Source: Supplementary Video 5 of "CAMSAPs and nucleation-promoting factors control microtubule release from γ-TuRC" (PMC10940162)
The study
The authors rebuild microtubule nucleation outside cells from purified parts. γ-tubulin-containing complexes (γ-TuCs, complete or partial γ-tubulin ring complexes) nucleate microtubules and can cap their minus ends. CAMSAP proteins are known to recognise free minus ends. The authors test how these two minus-end systems interact.

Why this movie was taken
It is one example from the assays with CAMSAP3. There are no cells. γ-TuCs purified from human HEK293T knock-in cells (GCP3-GFP, yellow) are held on the coverslip by anti-GFP nanobodies. The solution contains 25 µM porcine tubulin, about 2% labelled with rhodamine (cyan), 80 mM KCl and 5 nM mouse CAMSAP3 labelled with Alexa Fluor 647 (magenta). Single merged panel, TIRF microscopy at 30 °C, one frame every 3 s for 10 min (201 frames); clock at top right. Scale bar 2 µm. A white arrow at lower right marks the site to follow; other microtubules are also in view.

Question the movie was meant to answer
With CAMSAP3 present, what happens over time at the arrowed γ-TuC and at any microtubule end associated with it?

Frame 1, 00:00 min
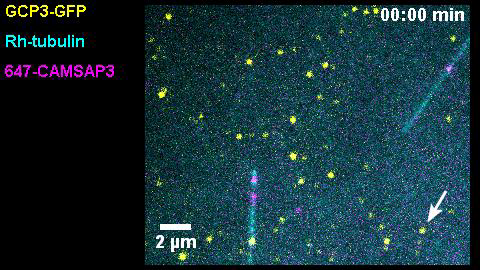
Γ-tubulin complexes template new microtubules: their γ-tubulins offer a lateral array onto which αβ-tubulin assembles, the plus end grows away, and the complex can stay behind as a minus-end cap. From other work, CAMSAPs recognise uncapped minus ends and decorate the lattice as those ends slowly grow. The two systems could therefore compete for one end, or CAMSAP3 could act on an end that γ-tubulin still holds. Anchoring the complexes by GCP3-GFP fixes each potential nucleation site in place, so a minus end that leaves its complex should be distinguishable from one that stays capped.

At the start, most complexes are idle: many GCP3 spots carry no tubulin polymer, as expected if nucleation is slow even with 25 µM tubulin. Their unequal brightness may reflect different GCP3 copy numbers, including partial rings or clusters. The arrowed complex is also bare, with no resolvable microtubule or CAMSAP3 signal. Two microtubules already exist elsewhere. One bears two CAMSAP3 patches near its visible end and crosses a GCP3 spot further along; the other carries a single CAMSAP3 spot. CAMSAP3 is thus concentrated on polymer rather than on idle complexes, but a single frame cannot show these microtubules' polarity or whether that GCP3 spot nucleated anything.

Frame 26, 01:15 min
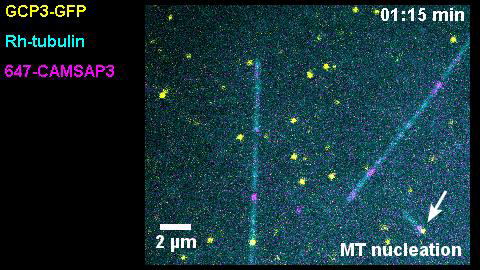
The arrowed complex has nucleated. Its γ-tubulins have probably got enough αβ-tubulin past the nucleation barrier for elongation to take over. It is still without resolvable polymer at 01:03, but by 01:15 a microtubule nearly 2 µm long runs from the anchored GCP3 spot. The free end is presumably the plus end and the base the minus end. CAMSAP3 already sits at that base, beside GCP3 on the polymer side, so γ-TuC and CAMSAP3 can share one minus-end region. Whether CAMSAP3 has reached an exposed terminus or merely nearby lattice is not yet clear: no gap separates polymer from complex.

The two older microtubules lengthen by roughly 6–7 µm, so their visible ends are probably plus ends. The CAMSAP3 patches near one of them at the start were therefore probably lattice-bound, not minus-end decoration: one soon vanished and the other stayed put as the tip grew away. Most other complexes remain idle.

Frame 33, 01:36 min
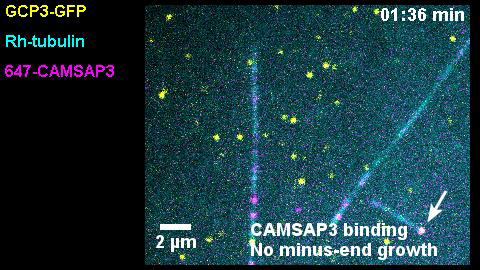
CAMSAP3 now settles at the minus end while γ-TuC still appears to hold it. The CAMSAP3 signal largely fades from the base by 01:18–01:21, so the patch I reported at 01:15 was probably a brief encounter. It returns and, from 01:30, persists in each frame shown, overlapping the GCP3 spot. Patches near the free tip at 01:24–01:30 are gone by 01:33, as expected for weak lattice binding, so the base is the more stable site.

The young microtubule lengthens by about 2 µm in 21 s, similar to the neighbouring older tip, which supports plus-end growth. It also swings around the complex, as though tethered only at its base. No polymer emerges behind GCP3, matching the authors' label of no minus-end growth.

CAMSAP3 may be reaching protofilaments that an incomplete or loosened γ-TuC leaves exposed. Binding alone has not yet released the end; whether it is weakening the attachment cannot be judged here.

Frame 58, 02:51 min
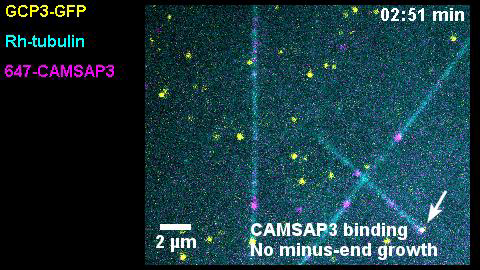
The γ-TuC still holds the minus end while CAMSAP3 stays bound there, and the microtubule grows only from its plus end. The polymer goes from about 4 to 9 µm in 75 s, while its base stays on the same GCP3 spot and nothing emerges behind it. CAMSAP3 overlaps GCP3 in the frames shown, with varying brightness, so its molecules may be exchanging or changing in number.

The lattice offers an internal check. A CAMSAP3 patch near the advancing tip at 02:00 stays about 5.5 µm from the base through 02:51 while the tip grows more than 3 µm beyond it. If the patch keeps its place on the lattice, tubulin is not being inserted at the base and pushing the polymer outward. The crossing older microtubule may help hold that patch, however.

The swinging subsides after the two microtubules cross, probably because contact restrains the shaft. CAMSAP3 and γ-TuC can therefore coexist for over a minute without visible release; partial exposure of the end remains a guess.

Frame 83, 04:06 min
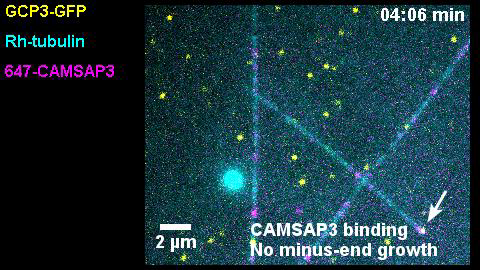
The plus end keeps adding tubulin while γ-TuC and CAMSAP3 still share a static minus end. The visible microtubule extends from about 9 to almost 14 µm and reaches the older neighbouring microtubule by 03:42, at roughly 5–6 µm per minute, so CAMSAP3 at the base does not impede plus-end assembly. No tip then emerges beyond that neighbour: the plus end may have stalled there or turned along it, where the two polymers cannot be separated.

At the base, GCP3 stays in place, no polymer emerges behind it, and CAMSAP3 fluctuates in brightness without building a lengthening decorated stretch. That fits a minus end that is not growing, since in other work CAMSAP stretches form on newly added minus-end lattice. The shaft patch near the first crossing also remains about 5.5 µm from the base, while most other shaft patches change position or vanish. After roughly two and a half minutes together, CAMSAP3 binding still has not visibly released the end.

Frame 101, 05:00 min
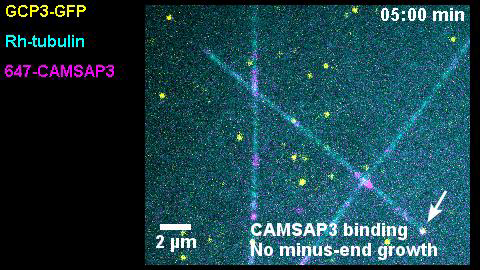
The plus end has passed the obstacle while γ-TuC keeps the minus end static. A stub of polymer first shows beyond the older microtubule at about 04:09–04:12, roughly half a micrometre along it from the point of contact, and the shaft straightens across it by 04:24. The tip was therefore out of sight for about 30 s, and probably ran a short way along its neighbour before escaping. Growth averages about 2.5 µm per minute across the encounter, then recovers to nearly 5, putting the polymer at about 18.5 µm by 05:00. Contact slowed plus-end assembly without ending it.

At the base, CAMSAP3 falls close to background at 04:48–04:51 and is back at 04:54, while GCP3 stays and no polymer emerges behind it. CAMSAP3 thus exchanges at this end, and γ-TuC keeps hold through the brief gap.

The obstacle offers a contrast. Since about 01:30 its tubulin pattern and several CAMSAP3 patches have slid together by more than 1 µm, away from its plus end and past fixed GCP3 spots. Its own minus end is out of view and probably not anchored, so a lattice can slide on this surface; the arrowed one does not.

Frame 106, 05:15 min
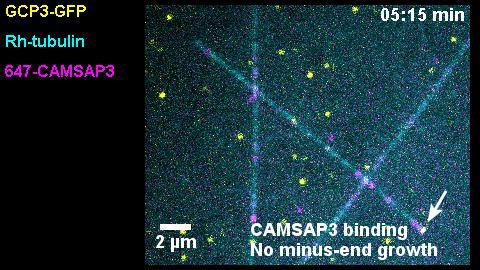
The γ-TuC still keeps the minus end static, and tubulin is being added only at the plus end. The tip advances by about 0.8 µm in 15 s, nearer 3 than 5 µm per minute. That could be ordinary growth fluctuation, since the faint, free tip is hard to place and may be tilting out of the evanescent field.

GCP3 stays at the base with CAMSAP3 signal on it, and no polymer emerges behind it. At 05:15 CAMSAP3 also sits just to the polymer side of GCP3. Similar patches about 1 µm from the base at 05:03 and 05:12 did not stay put, so this is more likely transient lattice binding than the start of a minus-end stretch.

The patch about 5.5 µm from the base holds its position, while its neighbour on the base side of the crossing is lost at 05:09–05:12 and back at 05:15. CAMSAP3 thus turns over at one site while staying at another, and the steady patch again argues against tubulin insertion at the base.

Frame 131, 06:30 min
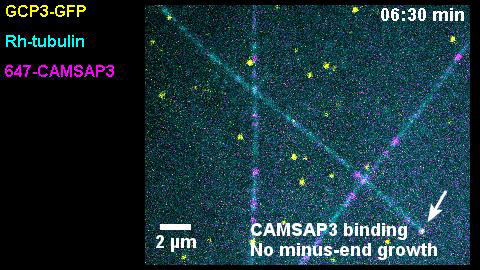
The γ-TuC still caps the arrowed minus end with CAMSAP3 beside it, about five minutes after CAMSAP3 settled there. Their signals remain superimposed at the same anchored base and no polymer emerges behind it. The patch I noted on the polymer side of GCP3 at 05:15 does not develop into a lengthening stretch, which supports transient lattice binding, and the patch about 5.5 µm from the base stays put.

The plus end advances roughly 2 µm by 05:39, back to about 5 µm per minute, so the earlier slowdown was probably fluctuation or a poorly resolved tip. At about 06:00 the microtubule reaches the field edge, over 22 µm from its base, and later plus-end behaviour can no longer be followed.

CAMSAP3 binds lattice in two ways. Many patches appear and fade within a frame or two, but several on the two older microtubules have lasted for minutes. Those on the microtubule crossed second kept their spacing as its lattice slid, so they are held by polymer; that slide ends by about 05:45. Most idle γ-TuCs lack obvious CAMSAP3, so CAMSAP3 probably recognises microtubule structure at the capped end rather than γ-TuC alone, though which exposed surface it uses is unresolved.

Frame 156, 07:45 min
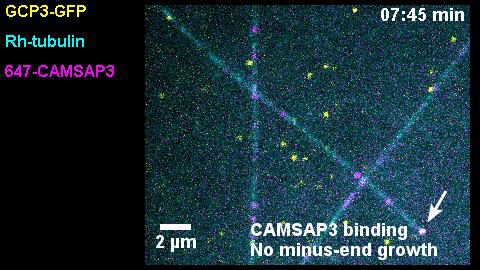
The γ-TuC still holds the arrowed minus end static while CAMSAP3 remains with it. The base does not move, no polymer emerges behind it, and CAMSAP3 overlaps GCP3 and looks somewhat stronger from 07:21. That may mean extra molecules binding, but similar fluctuations came earlier.

CAMSAP3 is more active on the lattice between base and crossing. A bright patch lies about 2 µm from the base at 06:42, but the patches seen later lie at different distances, up to nearly 4 µm. Without steady outward movement or a lengthening stretch, this fits binding, unbinding or diffusion on existing lattice rather than minus-end growth. The patch about 5.5 µm out remains fixed.

On the older crossing microtubule, a GCP3 spot appears beside CAMSAP3 by 07:33 and persists at 07:45. A γ-TuC may have landed there, but whether on the lattice or the nearby coverslip is unclear. Several idle GCP3 spots dim, through bleaching or detachment.

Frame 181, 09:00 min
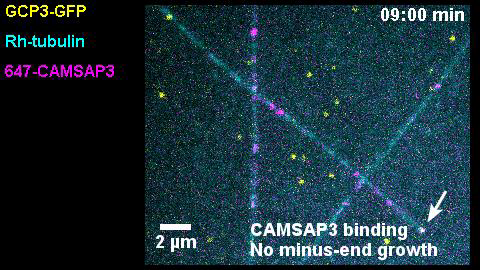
The γ-TuC keeps the arrowed minus end static, and CAMSAP3 stays with it, now about seven and a half minutes after settling there. GCP3 and CAMSAP3 still overlap at an unmoved base with no polymer behind it. The brighter CAMSAP3 signal I noted from 07:21 has subsided, so it was probably fluctuation.

CAMSAP3 keeps exchanging along the lattice between base and crossing. Its patches lie close beside the base at 08:33, about 3 µm out at 08:36, 1.3 µm at 08:39, nearly 4 µm at 08:51, beside the base again at 08:54 and 2.8 µm at 09:00. Positions that jump by micrometres within seconds, with no steady outward order, fit molecules binding and leaving or diffusing on existing polymer; a minus end adding tubulin would leave a stretch that lengthens from the base. The patch about 5.5 µm out remains fixed, again giving no sign of tubulin insertion at the base.

On the older crossing microtubule, the GCP3 spot keeps its place but is dim by 09:00, while CAMSAP3 beside it varies. No branch grows from it, so there is no evidence that it nucleates.

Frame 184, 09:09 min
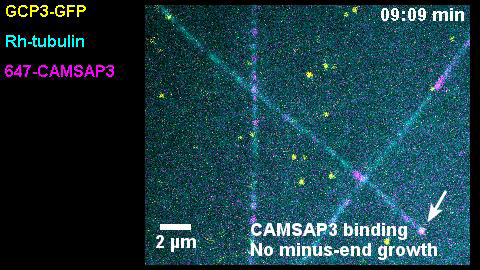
The γ-TuC still holds a static minus end at the arrow, while CAMSAP3 rapidly redistributes along existing lattice. GCP3 does not move and no polymer emerges behind it. CAMSAP3 lies just to the polymer side at 09:06 and overlaps GCP3 again at 09:09, so this looks like local exchange or short-range diffusion rather than the start of a decorated stretch.

Two bright patches about 12 µm along the shaft vanish within 3 s, and two others brighten beside the crossing on the older microtubule at 09:03, then largely fade by 09:09. The patch nearly 3 µm from the base is also lost, with others at about 2 µm and then 1.3 µm, so these scattered patches still follow no outward order. The patch about 5.5 µm out persists.

On the older microtubule, CAMSAP3 spreads over roughly 1 µm beside the still-present GCP3 spot at 09:09. Polymer continues on both sides, so this is probably lattice binding, not a new minus end.

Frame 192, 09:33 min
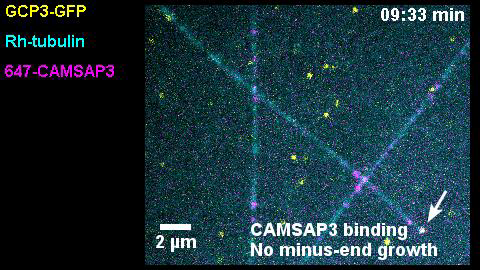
The γ-TuC still caps the arrowed minus end, about eight minutes after CAMSAP3 settled there. GCP3 has not moved, no polymer emerges behind it, and CAMSAP3 overlaps it through 09:30. The signal looks weaker at 09:33, but one frame of dimming is within its earlier fluctuations and does not show release. Patches on the polymer side lie about 2.4 µm from the base at 09:12, 1.5 µm at 09:18 and 1 µm at 09:33, too scattered to be a growing minus-end stretch.

The older crossing microtubule tests the lattice-binding reading I gave at 09:09. CAMSAP3 beside its GCP3 spot breaks up by 09:12, is nearly absent at 09:21–09:24, then partly returns by 09:33, while polymer remains continuous on both sides. That supports reversible lattice binding rather than a new minus end.

At the crossing, the patch about 5.5 µm out persists while a second, on the older microtubule, comes and goes. Contact may favour retention or rebinding there, though this is a guess.

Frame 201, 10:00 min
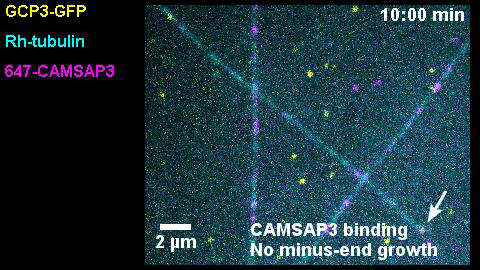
The γ-TuC reaches the end of the recording still holding the minus end, with CAMSAP3 at that end for about eight and a half minutes, apart from brief dimming, and no visible release. The dimming at 09:33 was fluctuation: CAMSAP3 on GCP3 brightens again by 09:45 and, though weaker, remains at 10:00. The base has not moved and no polymer emerges behind it. GCP3 there is dimmer than at the start, but most idle complexes have dimmed too, so bleaching is explanation enough.

Patches between base and crossing, near 2.3 µm at 09:36, 2.3 and 3.6 µm at 09:48 and 1.5 µm at 09:54, still form no extending stretch. The patch about 5.5 µm out persists, while CAMSAP3 beside the older microtubule's GCP3 spot repeatedly disappears and returns, as expected for reversible lattice binding.

A few CAMSAP3 spots also appear away from polymer and GCP3, probably adsorbed to glass. One such spot lasted from the start to about 05:30, so persistence alone does not prove binding. Timing is better evidence at the arrow: CAMSAP3 was absent from the bare complex and came only once polymer had formed. Probably CAMSAP3 reaches part of the minus end while γ-TuC contacts still block tubulin addition; these images cannot resolve that geometry.

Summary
Γ-TuC templates a microtubule and can cap its minus end, while CAMSAP3 binds minus ends and, weakly, lattice. The arrowed GCP3 complex is bare at 00:00; polymer is first visible at about 01:09, and by 01:15 the microtubule is nearly 2 µm long. CAMSAP3 visits the base at 01:15, largely leaves by 01:18–01:21, then settles from about 01:27. It stays until 10:00 with fluctuating intensity, except at 04:48–04:51, when it falls close to background. The young microtubule swings about its anchored base until it crosses an older one at about 01:51. Its plus end adds tubulin at roughly 5–6 µm per minute, slows at a second older microtubule from about 03:42, emerges beyond it at about 04:09–04:12, and reaches the field edge at about 06:00, over 22 µm from the base. The minus end stays put throughout: no polymer emerges behind GCP3 and no lengthening CAMSAP3 stretch forms. Many lattice patches of CAMSAP3 come and go, but several persist for minutes. Most γ-TuCs remain idle.

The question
At the arrowed site, the γ-TuC nucleates a microtubule, CAMSAP3 joins the same minus-end region within seconds, and the two coexist for about eight and a half minutes without visible release or minus-end growth. The movie answers clearly what happens at this site: 00:00–01:15 shows nucleation, 01:27 onward shows settled binding, and 02:51, 05:15, 09:00 and 10:00 show the unmoved base. Once the shaft has settled, its tubulin pattern also stays within about 0.1 µm of its place, whereas the lattice of the second older microtubule slides about 1.5 µm between 01:30 and 05:45. In other recordings of this series, release is unmistakable: the microtubule leaves its complex, or a CAMSAP3-coated stretch grows behind it. In other work without CAMSAP3, γ-TuRCs hold the ends they nucleate for tens of minutes (PMC9930161), so holding on here is ordinary capping that CAMSAP3 has not overcome. The movie does not answer how. Overlap at light-microscope resolution cannot show whether CAMSAP3 touches the terminal tubulins, adjacent lattice or γ-TuC itself, or whether the ring is partial. One example also cannot say how often CAMSAP3 binding leads to release, or whether release would come later.

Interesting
1. CAMSAP3 reaches the base within about 6 s of the polymer becoming visible and settles within about 20 s. The γ-TuC may leave a binding surface exposed from nucleation onward. That need not mean a partial ring: CAMSAP2 binds γ-TuRC-capped minus ends from frog egg extract, where some protofilaments are misaligned with a partly closed ring (PMC11099078). I am confident of the timing, not of the cause. GCP3 copy number at CAMSAP3-positive and CAMSAP3-negative ends, plus cryo-EM of ends bound by CAMSAP3, would test it.

2. Some lattice patches of CAMSAP3 are as long-lived as the one at the base: one about 5.5 µm along the new microtubule, one on the first older microtubule, and several on the second. Most of these appear close behind a growing plus end as it passes, and those on the second older microtubule travel with its sliding lattice, so they are bound to polymer. Growing ends may leave defects or locally altered lattice; CAMSAP3's D2 region prefers expanded lattice in other work (PMC9998277). I am fairly confident of where they first appear, not of the cause. A plus-end marker and a labelled nucleotide-state or defect probe would test it. The 5.5 µm patch itself could still be glass-bound, since its lattice never moves.

3. The plus end was hidden for about 30 s at the second older microtubule and grew at less than half its usual rate. It emerged about 0.5 µm along that neighbour from the contact point, so it probably ran along it briefly before escaping. An end-binding protein as tip marker would show whether growth stalled or only slowed.

